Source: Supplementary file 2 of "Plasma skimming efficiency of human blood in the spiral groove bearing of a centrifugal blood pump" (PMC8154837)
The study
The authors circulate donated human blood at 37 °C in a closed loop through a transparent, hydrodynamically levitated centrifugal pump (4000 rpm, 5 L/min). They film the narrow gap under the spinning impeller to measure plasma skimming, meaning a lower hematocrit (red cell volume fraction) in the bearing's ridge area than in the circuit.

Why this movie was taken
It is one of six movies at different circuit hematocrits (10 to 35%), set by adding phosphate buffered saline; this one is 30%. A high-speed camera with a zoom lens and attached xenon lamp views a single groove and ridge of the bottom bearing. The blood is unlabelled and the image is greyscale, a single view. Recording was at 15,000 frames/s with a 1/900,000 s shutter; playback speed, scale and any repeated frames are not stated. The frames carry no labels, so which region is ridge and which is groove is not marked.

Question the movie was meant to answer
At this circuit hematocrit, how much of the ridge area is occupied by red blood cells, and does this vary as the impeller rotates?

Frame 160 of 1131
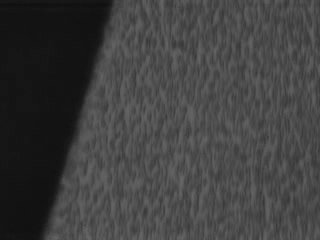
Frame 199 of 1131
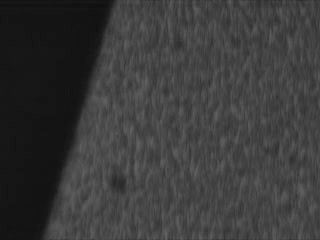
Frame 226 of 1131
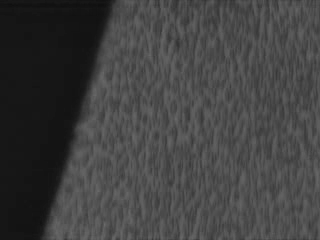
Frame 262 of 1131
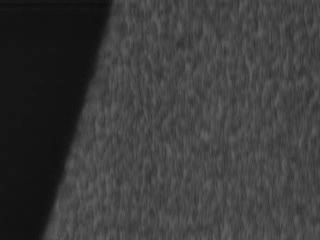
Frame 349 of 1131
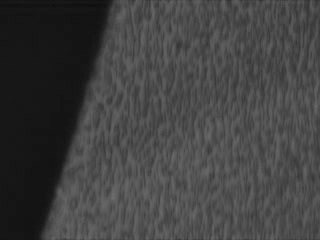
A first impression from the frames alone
A pale zone beside the groove may recur at one impeller angle, as if cell-poor or thinner film appears there first. At frame 535, as a strong clear phase opens, the film beside the groove is paler than the film farther in, with short or less aligned marks; by 548 the film is clear more broadly. At 910, 375 frames later and so at the same angle, a paler, detail-poor strip lies at the same edge; frame 160, one turn before 535, hints at the same. The notes treated these separately, as a transient patch and as compression. Recurrence at one angle makes a physical origin worth testing: thinning that starts at the groove side, or a short-lived plasma-rich layer drawn in along the edge, which would be skimming caught as it occurs.

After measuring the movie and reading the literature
Cells enter and clear from groove side first
The pale patch beside the groove is probably, but not certainly, a mark on the spinning impeller; separately, in the two dilute-blood movies where cells can be seen, red cells sweep onto the ridge, and clear from it, almost always starting at the groove side.

Blood in this pump is dragged through a thin gap between a spinning impeller and a grooved floor. The first reader saw a pale zone beside the groove at frames 160, 535 and 910, one turn apart, and asked whether cell-poor or thinner film appears there first. Film thickness was never recorded within a turn, so the thinning half of the question cannot be answered.

The turn length is right: brightness repeats after 375 file frames at 0.99. A pale patch is there in 3 of 3 turns, at the 93rd to 99th percentile of comparable windows. It lasts about one frame and lies at different heights along the edge. The edge-to-interior contrast is otherwise ordinary at this angle.

Is it a mark on the impeller? The evidence is mixed. Against: in the other five movies only 5 of 15 turns show it above the 90th percentile at the matched angle, and none at 20%. For: at 10% hematocrit one frame shows a haze at that angle and place, the largest of 565 frames against its own interior and brighter than the same spot when no cells are there, so missing cells cannot explain it. A dark band crosses once per turn at 30% and 10%, so rotor marks do exist. I put a rotor mark at about 60%, with chance texture the main rival.

The reader's wider idea, that change begins at the groove side, holds better. In all six movies and 18 of 18 turns brightness changes at the edge before the interior, also with rotor-mark angles left out. At the reader's own angle the order is the same in 18 of 18 turns, but at 30% the delay is only 0.8-1.8 file frames, at or below the sampling step.

Only at 10% and 15% can cells be followed. There 20 of 22 fitted arrivals and 25 of 25 fitted clearances start at the groove edge; other thresholds give 39 of 40 and 44 of 46, with few exceptions. These are repeats of a handful of angles over three turns. Frames 149-155 show cells crossing an almost empty ridge; frames 305-319 show it emptying in the same direction. So the edge becomes cell-poor first, but also cell-rich first: no lasting plasma layer is seen along it.

The paper plots whole-ridge occupancy against impeller phase, with these dips, but no order in space. A later design paper says shear-driven flow carries cells from groove to ridge. The fronts look like a time-resolved case of that route. Cause and timing, by vane pressure, rotor tilt or gap change, remain untested.

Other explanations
Film thins first at the groove side (20% as a main part): untested, as gap height was not recorded within a turn. Cells are seen arriving as well as leaving, which favours transport, but thinning could set the timing.

Plasma layer confined to the edge at this angle (10%): the 10% edge does become cell-poor first at this angle (frames 305-319), which fits the reader's idea for a few frames; but the clearing crosses the whole ridge, and cell-rich fluid also starts at the edge.

Rotor marks alone make the brightness lag (10%): with mark angles left out the lag stays in 18 of 18 movie-turns, though usually smaller. Cell detection gives the same order. Fronts (59-74 px per recorded frame) and the dark band (80-90 px between decoded frames) have similar speed, so rotor-locked pattern and carried fluid are not separated.

Chance or compression texture (25% for the 30% patch): single turns are at the 93rd-99th percentile only, the other movies repeat it in 5 of 15 turns, and the angle was chosen by eye; first rank over three turns in the same movie is not an independent test.

Fixed illumination gradient: edge about 3% brighter on average; explains a constant pale edge, not a lag.

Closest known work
PMC8154837 (source, opened): same movies; phase-repeating occupancy of the whole ridge; no spatial order.

PMC11345322 (opened in part), the nearest outside paper: measures flow direction against the groove edge over 20 frames in one rotation at 0.1% hematocrit, plots occupancy over 100 ms at 1%, and states that Couette flow carries red cells from groove gap to ridge gap. Same transport route; different pump and groove shape. Left as new: both arrival and clearance cross the ridge as fronts from the groove edge, repeated at fixed rotor angles.

PMC10456677, PMC11205544 (search openings only): cell-free layers in narrow gaps; no groove or rotor phase.

Murashige 2016, Leslie 2013, Jiang 2022: seen only in a reference list, not read, so earlier print cannot be excluded.

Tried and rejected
Standing edge strip at this angle: not elevated. Patch angle in other movies as proof of a rotor mark: 45th of 375 pooled (its later sections crashed, rerun), 5 of 15 turns. Median crossing times for 10% clearances are not strictly ordered strip by strip (nearest strip -2.4, next -3.3, farthest 0.4), though every fitted slope is positive. Half-rise times in single turns are uneven, e.g. 35% turn 1 and 10% turn 2. Speed in micrometres: no scale. The cell detector plateaus near 65-70 per 10,000 px at 15%; used for timing, not counts.

